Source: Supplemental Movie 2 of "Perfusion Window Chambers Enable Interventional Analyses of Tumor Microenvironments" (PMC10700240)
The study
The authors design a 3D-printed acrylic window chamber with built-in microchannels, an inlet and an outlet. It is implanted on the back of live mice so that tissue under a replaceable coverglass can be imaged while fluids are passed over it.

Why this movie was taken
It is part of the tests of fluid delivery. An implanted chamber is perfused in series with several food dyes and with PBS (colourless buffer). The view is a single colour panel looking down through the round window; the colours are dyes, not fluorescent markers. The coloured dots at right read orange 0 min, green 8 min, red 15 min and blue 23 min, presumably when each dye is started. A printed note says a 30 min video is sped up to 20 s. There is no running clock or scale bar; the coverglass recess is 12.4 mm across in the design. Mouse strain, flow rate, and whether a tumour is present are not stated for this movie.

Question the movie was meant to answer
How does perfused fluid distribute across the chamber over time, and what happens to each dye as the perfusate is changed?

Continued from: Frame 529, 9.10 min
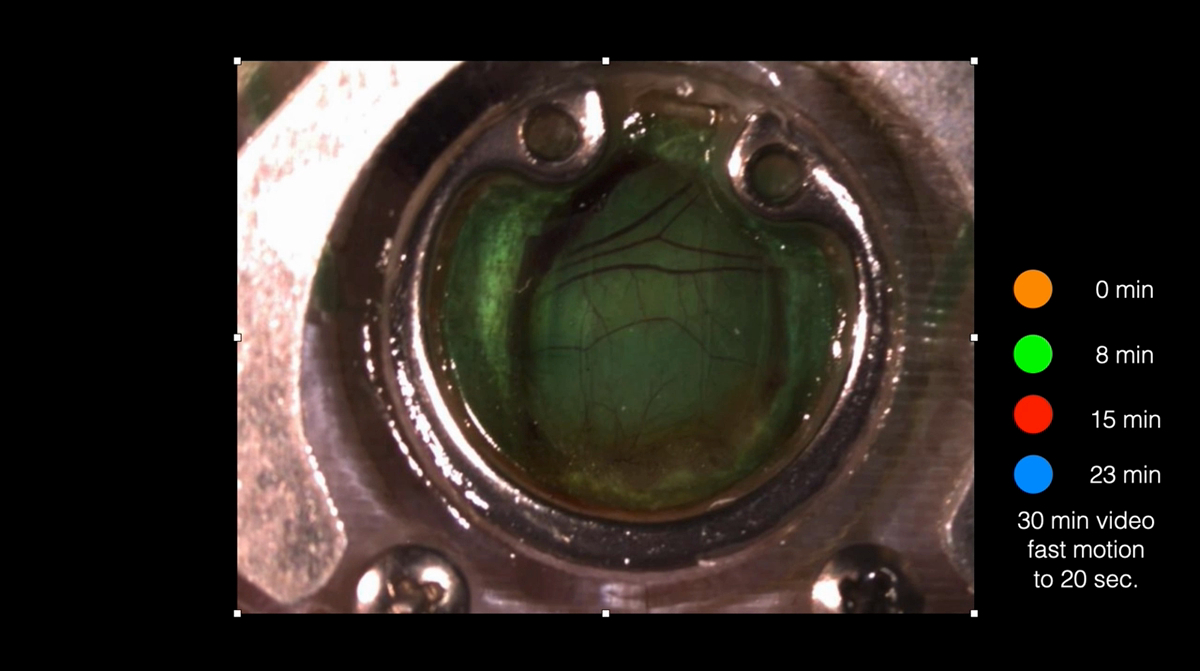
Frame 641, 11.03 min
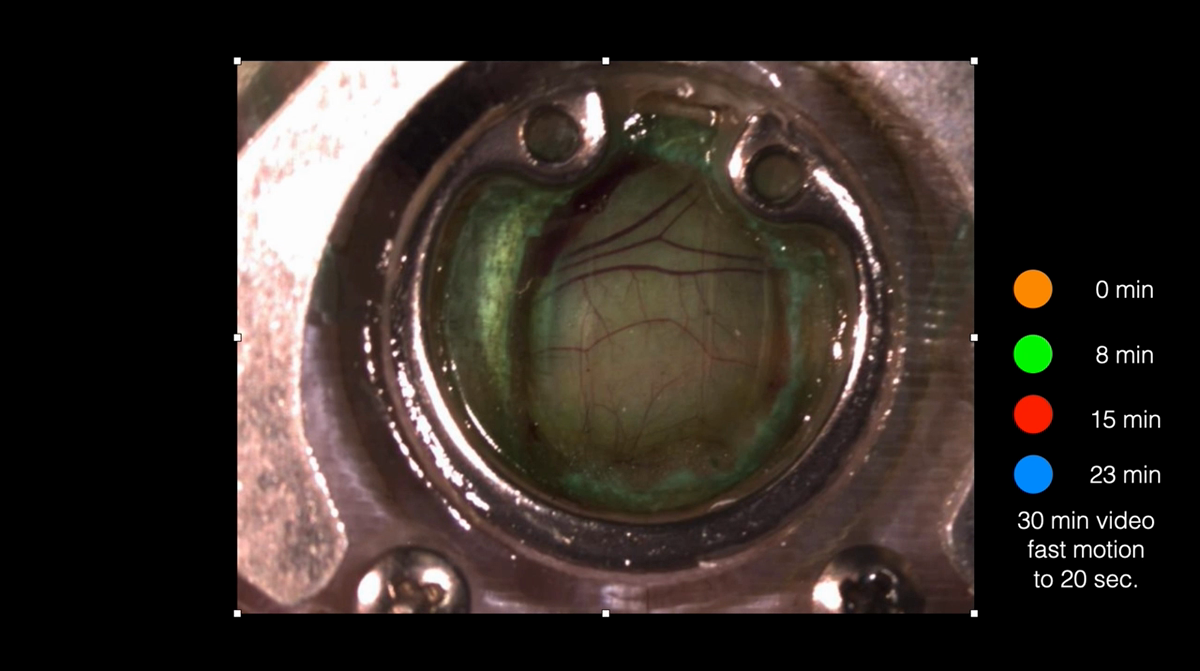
The green dye is now being washed off the skin, probably by an unlabelled buffer step, after completing its exchange with orange. Green deepens until about 10.07 min, with a short partial fade near 9.4 min, and the far end has by then lost most of its yellow-orange, so much of that earlier crescent was probably slowly exchanging fluid rather than orange fixed in tissue. The middle then pales from deep green to olive-tan between about 10.2 and 11.03 min, regaining roughly two thirds of the red light it had lost; the clotted side follows a few seconds later and the venule region about a quarter of a minute later.

Most of this loss takes about a minute, much faster than the stepwise orange wash, so most of the green over the middle was probably mobile surface fluid. The remaining olive tint could be slow layers or dye in interstitium. The gutters and far rim stay green to teal, through poor flushing, dye held in cut tissue, or the older blue residue.

The arching vessel and its branches regain their redness without obvious change in course or width, supporting optical masking rather than deoxygenation, and the dark blood at the cut margin remains in place.

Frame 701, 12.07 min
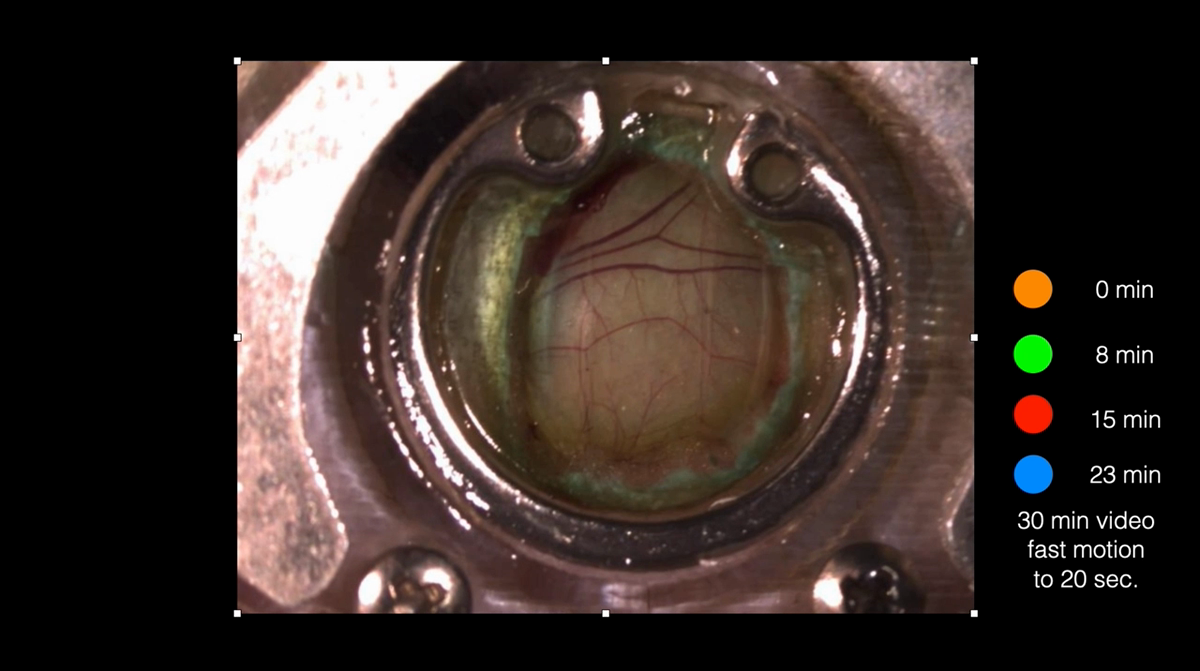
The skin continues to lose green dye, and the wash now reaches the regions that lagged. The middle turns from olive-tan toward tan-pink and the venule region follows, at about a third to a half of the earlier rate and without stopping by 12.07 min. A fast phase followed by a slower one fits surface fluid being flushed first, then slow layers or dye leaving interstitium. With this tail the green wash takes about two minutes, still faster than the orange one.

The far end keeps a yellow-olive crescent, again marking poor exchange, perhaps with some orange left. The clotted-side gutter clears to yellow-green. The cut rim stays teal beside cleared skin, which favours dye held in tissue there. It was grey-blue before the first dye and is now clearly greener, so at least part of this colour is probably green newly taken up over the older residue.

The vessels and clotted margin regain redness without visible change in course or width, as expected when the absorbing dye thins.

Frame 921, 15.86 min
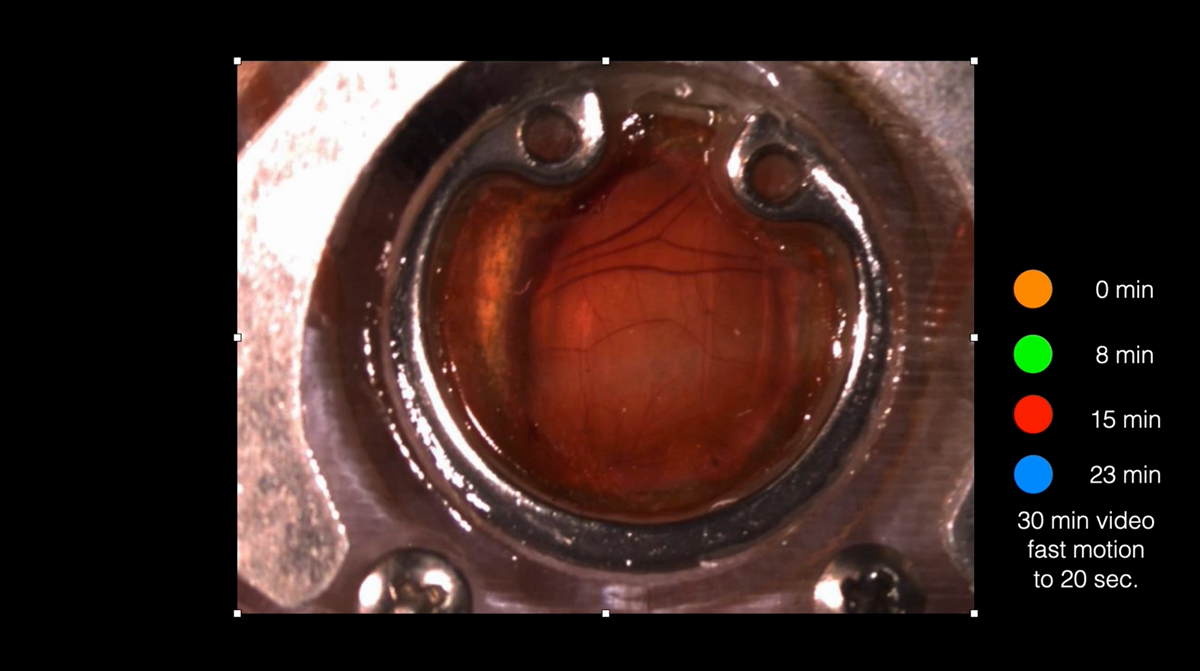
The red dye has now bathed the whole skin surface, and it is just starting to wash off. Until about 13.3 min the skin cleared a little more of its green while the cut rim stayed teal, consistent with dye trapped there. By 13.97 min red covers the skin and gutters, deepens until about 15.1 min, then thins by 15.86 min. The venule region and the side away from the clotted margin redden first and the far end last, as with orange and green. Diffusion would carry a small dye only about 0.2 mm during that arrival, so convection filled the space. On the way out the middle pales first while the venule region and edges stay red, as in the green wash; buffer is probably entering again.

Red seems to arrive more than a minute before its 15 min label. Fluid cannot arrive before it is started, so the frame times probably run slow relative to the run, and absolute delays should not be read from them.

The fine vessels nearly vanish, then the arching vessel returns on the same course. Red dye removes the green light that haemoglobin absorbs strongly, so this is optical masking; thicker trunks remain visible. The teal rim is mostly masked, so its retention cannot yet be judged.

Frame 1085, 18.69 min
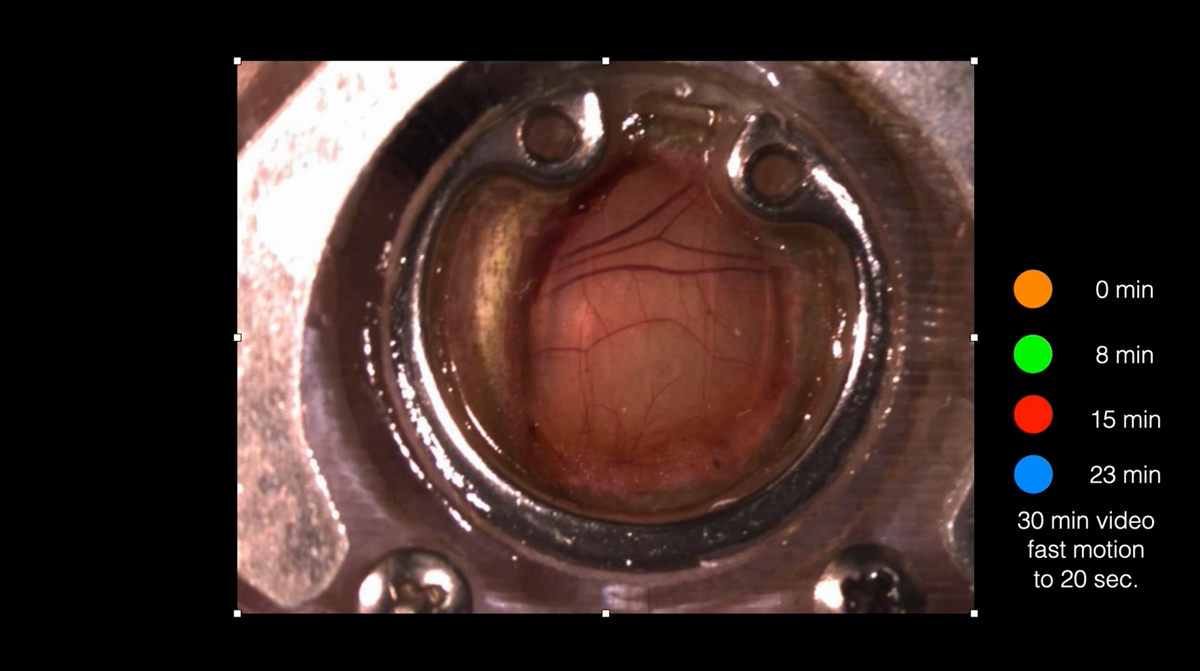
The red dye leaves the skin surface in stages, some remains in the cut rim, and a new fluid probably touches the venule region at the very end. The middle pales and the gutters lose most of their red by about 16.8 to 17.3 min, as expected when bulk flow flushes the open fluid. The skin then changes little until about 18.1 min, when the venule region and gutter lose a little more red, which suggests renewed exchange there, since dye diffusing out of tissue should fade more smoothly. In the last three seconds or so the skin over the venules does something different: it loses red light and turns greyer while the middle hardly changes. Washing out red dye would brighten it, so an added absorber, probably the front of the next dye, fits better.

The rim at the far end and opposite the clotted margin stays pink-red beside cleared gutter, so this colour probably lies in or on the tissue. Raw cut edges probably take up dye more readily than intact fascia. The rim's teal has not returned, so that stain was either exchanged or is masked by red.

The arching vessel and its fine branches reappear on the same course, with no obvious change in width.

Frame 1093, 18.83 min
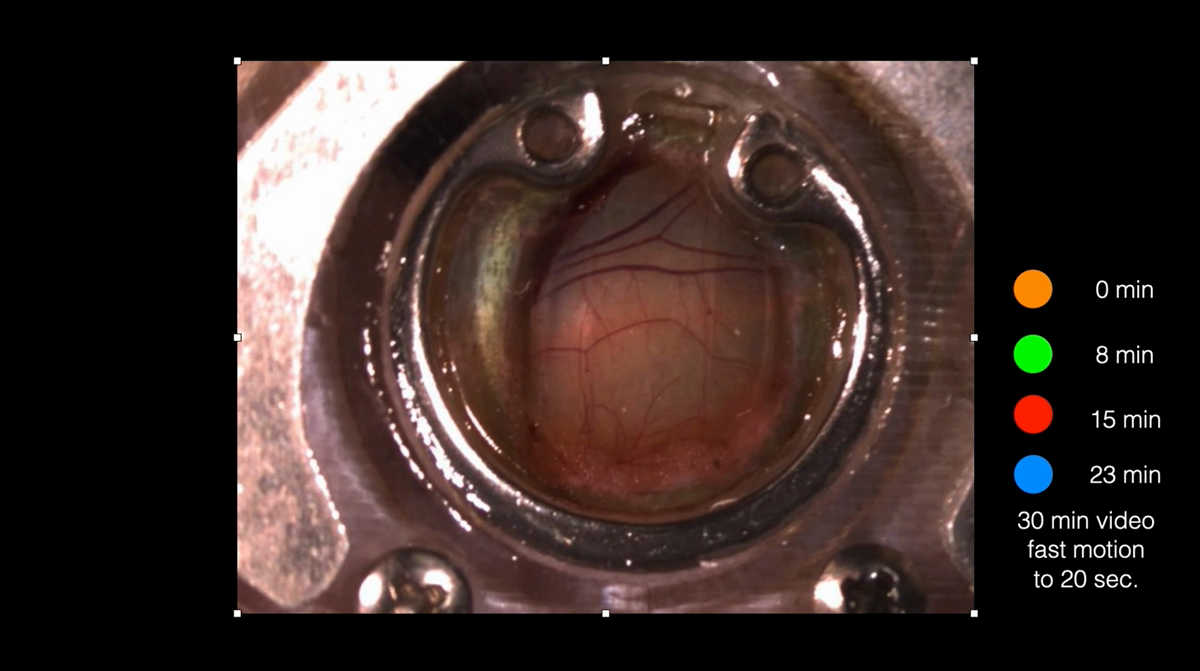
The fourth dye, blue, is now entering over the skin. Within about eight seconds the skin around the venules, where greying had just begun, turns from pink-red to slate grey, the side away from the clotted margin and the middle follow toward olive-grey, and the clotted-side gutter shifts from yellow to blue-green, most clearly near its port. Buffer washing out red should brighten the skin, but it darkens while the surrounding metal changes little, so an added absorber fits better. Diffusion would carry a small dye less than 0.1 mm in this time, so convection is delivering it. The frame time is about four minutes before the 23 min label; as with red, this more likely reflects a slow frame clock than dye running ahead of its start.

The far end stays red-brown, again exchanging last, and its cut rim keeps its red. The path differs from earlier dyes in one way: the front spreads through the venule region, nearest the ports, before it reaches the leading side lower down.

The arching vessel stays red and the venules look more purple, without visible change in course or width, so overlying dye explains their colour better than deoxygenation.

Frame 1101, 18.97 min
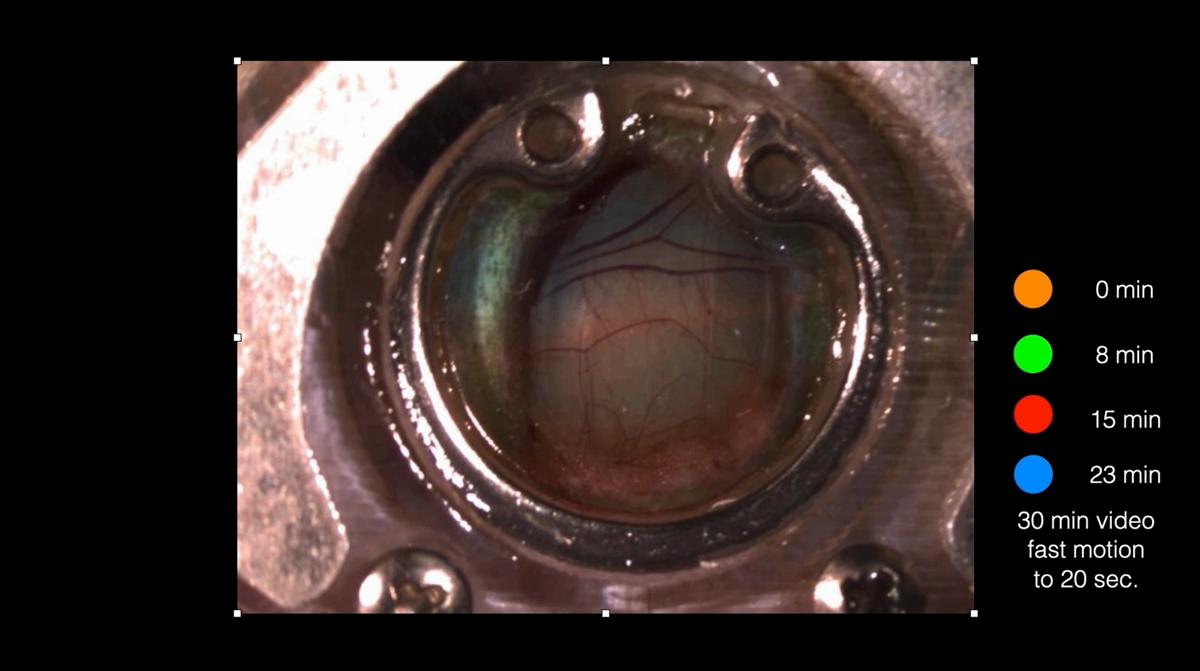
The fourth dye is now clearly bathing the skin, which firms up the last note's tentative reading. Within about eight seconds the venule region goes from slate to blue-grey, the gutter beside the clotted margin turns blue-green from its port toward the far end, and the middle loses most of its red-brown. A small dye would diffuse only about 0.1 mm in this time, so convection is again the carrier.

The exchange is patchy: a pink band around the arching vessel, strongest toward the clotted side, persists between greyed skin on both sides. Fluid may be passing around it, or the dye layer may be thinner there over slightly raised tissue. The far end and its cut rim stay red-brown, fitting slow exchange plus held red dye. The clotted-side gutter lagged with orange and green but colours early now, so my inference of entry from the opposite side is less secure.

The vessels keep their course, with no obvious change in width.

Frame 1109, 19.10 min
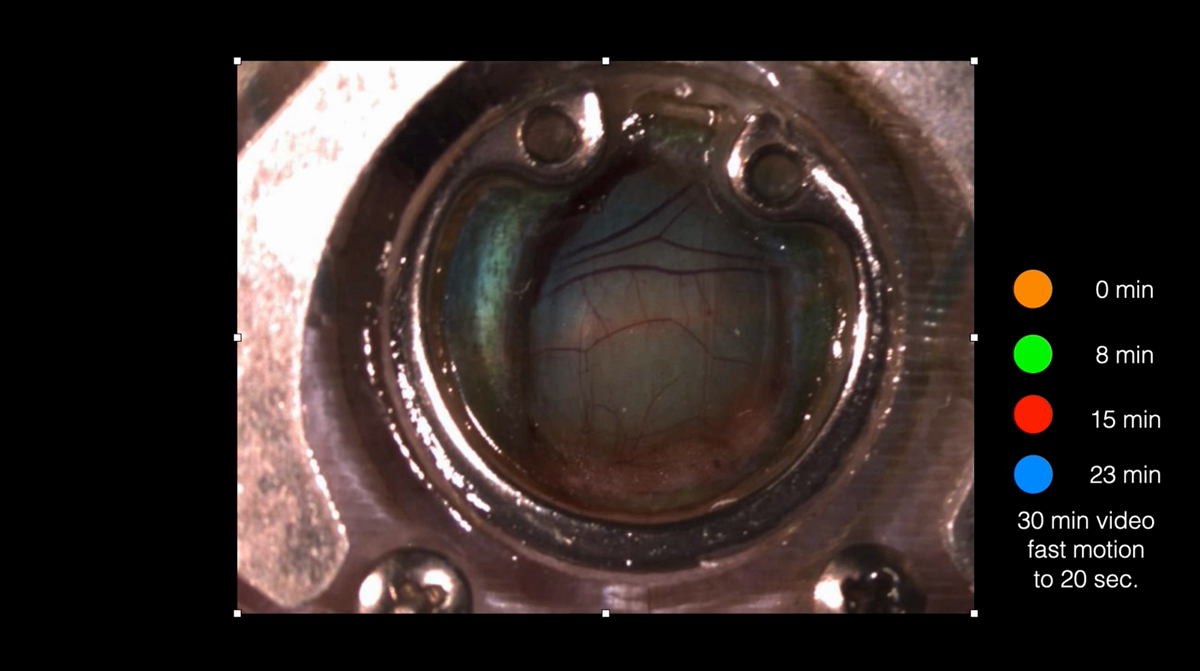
The blue dye keeps filling the space over the skin, and the pink band around the arching vessel is now yielding to it. Over about eight seconds that band narrows and dulls toward grey, leaving a faint pink patch nearest the clotted side, while the venule region deepens to blue-grey and the middle turns from olive toward grey-green. Such quick fading means much of the band's pink was not dye fixed in the tissue; it was probably residual red fluid being exchanged late, or skin seen through a thinner dye layer that is now becoming more concentrated.

The far end also dulls and its red-brown crescent retreats slightly, strongest now at the corner away from the clotted margin. As with green, this pocket is exchanging slowly rather than closed off, though red held in the cut rim could also be showing through the blue.

The arching vessel and venules darken on unchanged courses, with no obvious change in width, consistent with thickening overlying dye.

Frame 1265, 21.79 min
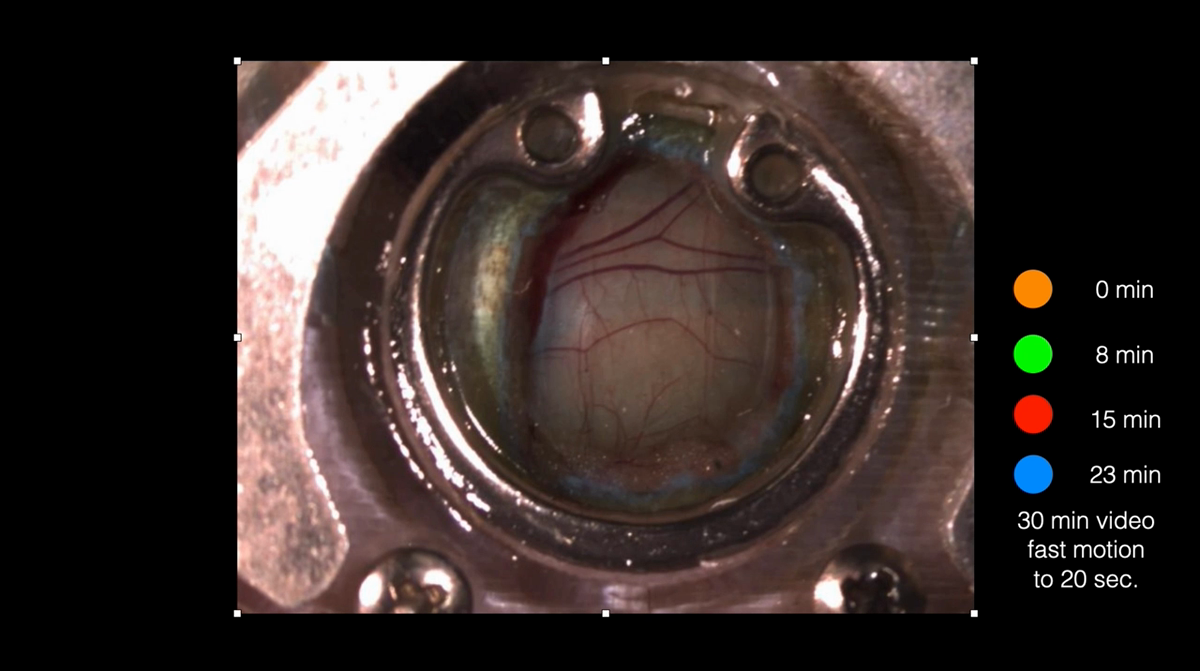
The blue dye completes its exchange over the skin and is then largely washed off, probably by another unlabelled buffer step, while blood spreads along the cut margin. Blue deepens until about 20.45 min, by which time the far end has lost most of its red-brown, so much of that crescent was slowly exchanging fluid. The skin then pales to tan-pink in a little over a minute, and the clotted-side gutter turns from blue-green to yellow. The venule region clears almost together with the middle, unlike in the green and red washes, while a strip between them lags, so flow paths probably vary between exchanges.

From about 20 min the dark-red band at the margin lengthens from near the lowest trunk toward the arching vessel, well over 1 mm by 21.79 min. Its edge is sharp and it keeps its colour as the blue fades, so this is probably blood creeping between tissue and glass, from fresh oozing or from pooled blood that has been moved; no leaking vessel is visible.

The cut rim stays blue beside cleared skin, as does a patch by the blood band, through dye held in exposed tissue or poorly swept fluid. The rim is bluer than before the first dye, when it was grey-blue, so part of this is probably new.

The vessels regain redness on unchanged courses without obvious change in width.

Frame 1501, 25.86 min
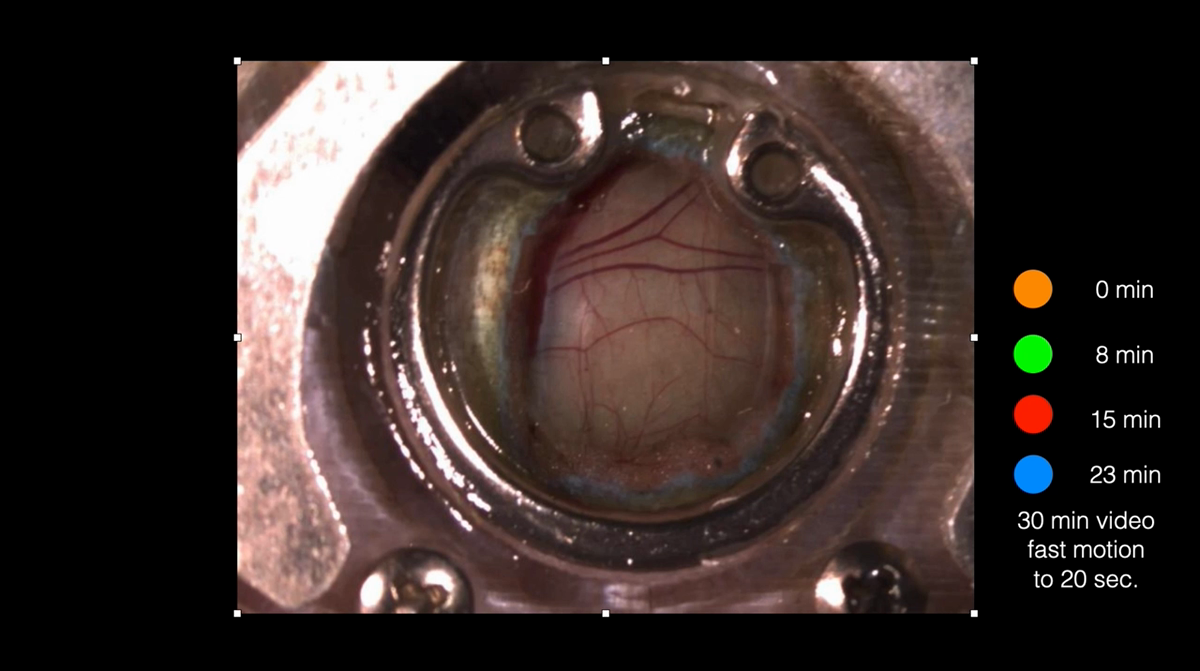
The skin surface loses most of its remaining blue dye, blood finishes spreading along the cut margin, and then the recording stops. By about 22.6 min the middle and far part turn from olive-tan to pinker tan, and the blue-grey patch beside the blood band shrinks and pales, so part of it was probably poorly swept fluid. The dark-red band reaches the end of the arching vessel by about 22.3 min, having gained roughly 2 mm since about 20 min. Blood from an opened edge or vessel, or older blood being displaced, could do this; the arching vessel itself stays continuous.

From about 22.8 min the picture is a held frame, without even breathing movement, so its steadiness says nothing about the tissue. It cannot show that dye in the rim resists further washing, or whether more blue arrives near the 23 min label. The tissue now matches the opening view, including the long blood band, so that view came from the end of this run.

The cut rim keeps its blue beside cleared skin and is bluer than at 1.52 min, so dye of this run has probably been held in exposed tissue there. The venules and arching vessel keep their courses and apparent widths, but the spreading blood means injury at the margin cannot be excluded, and permeability and flow remain untested.

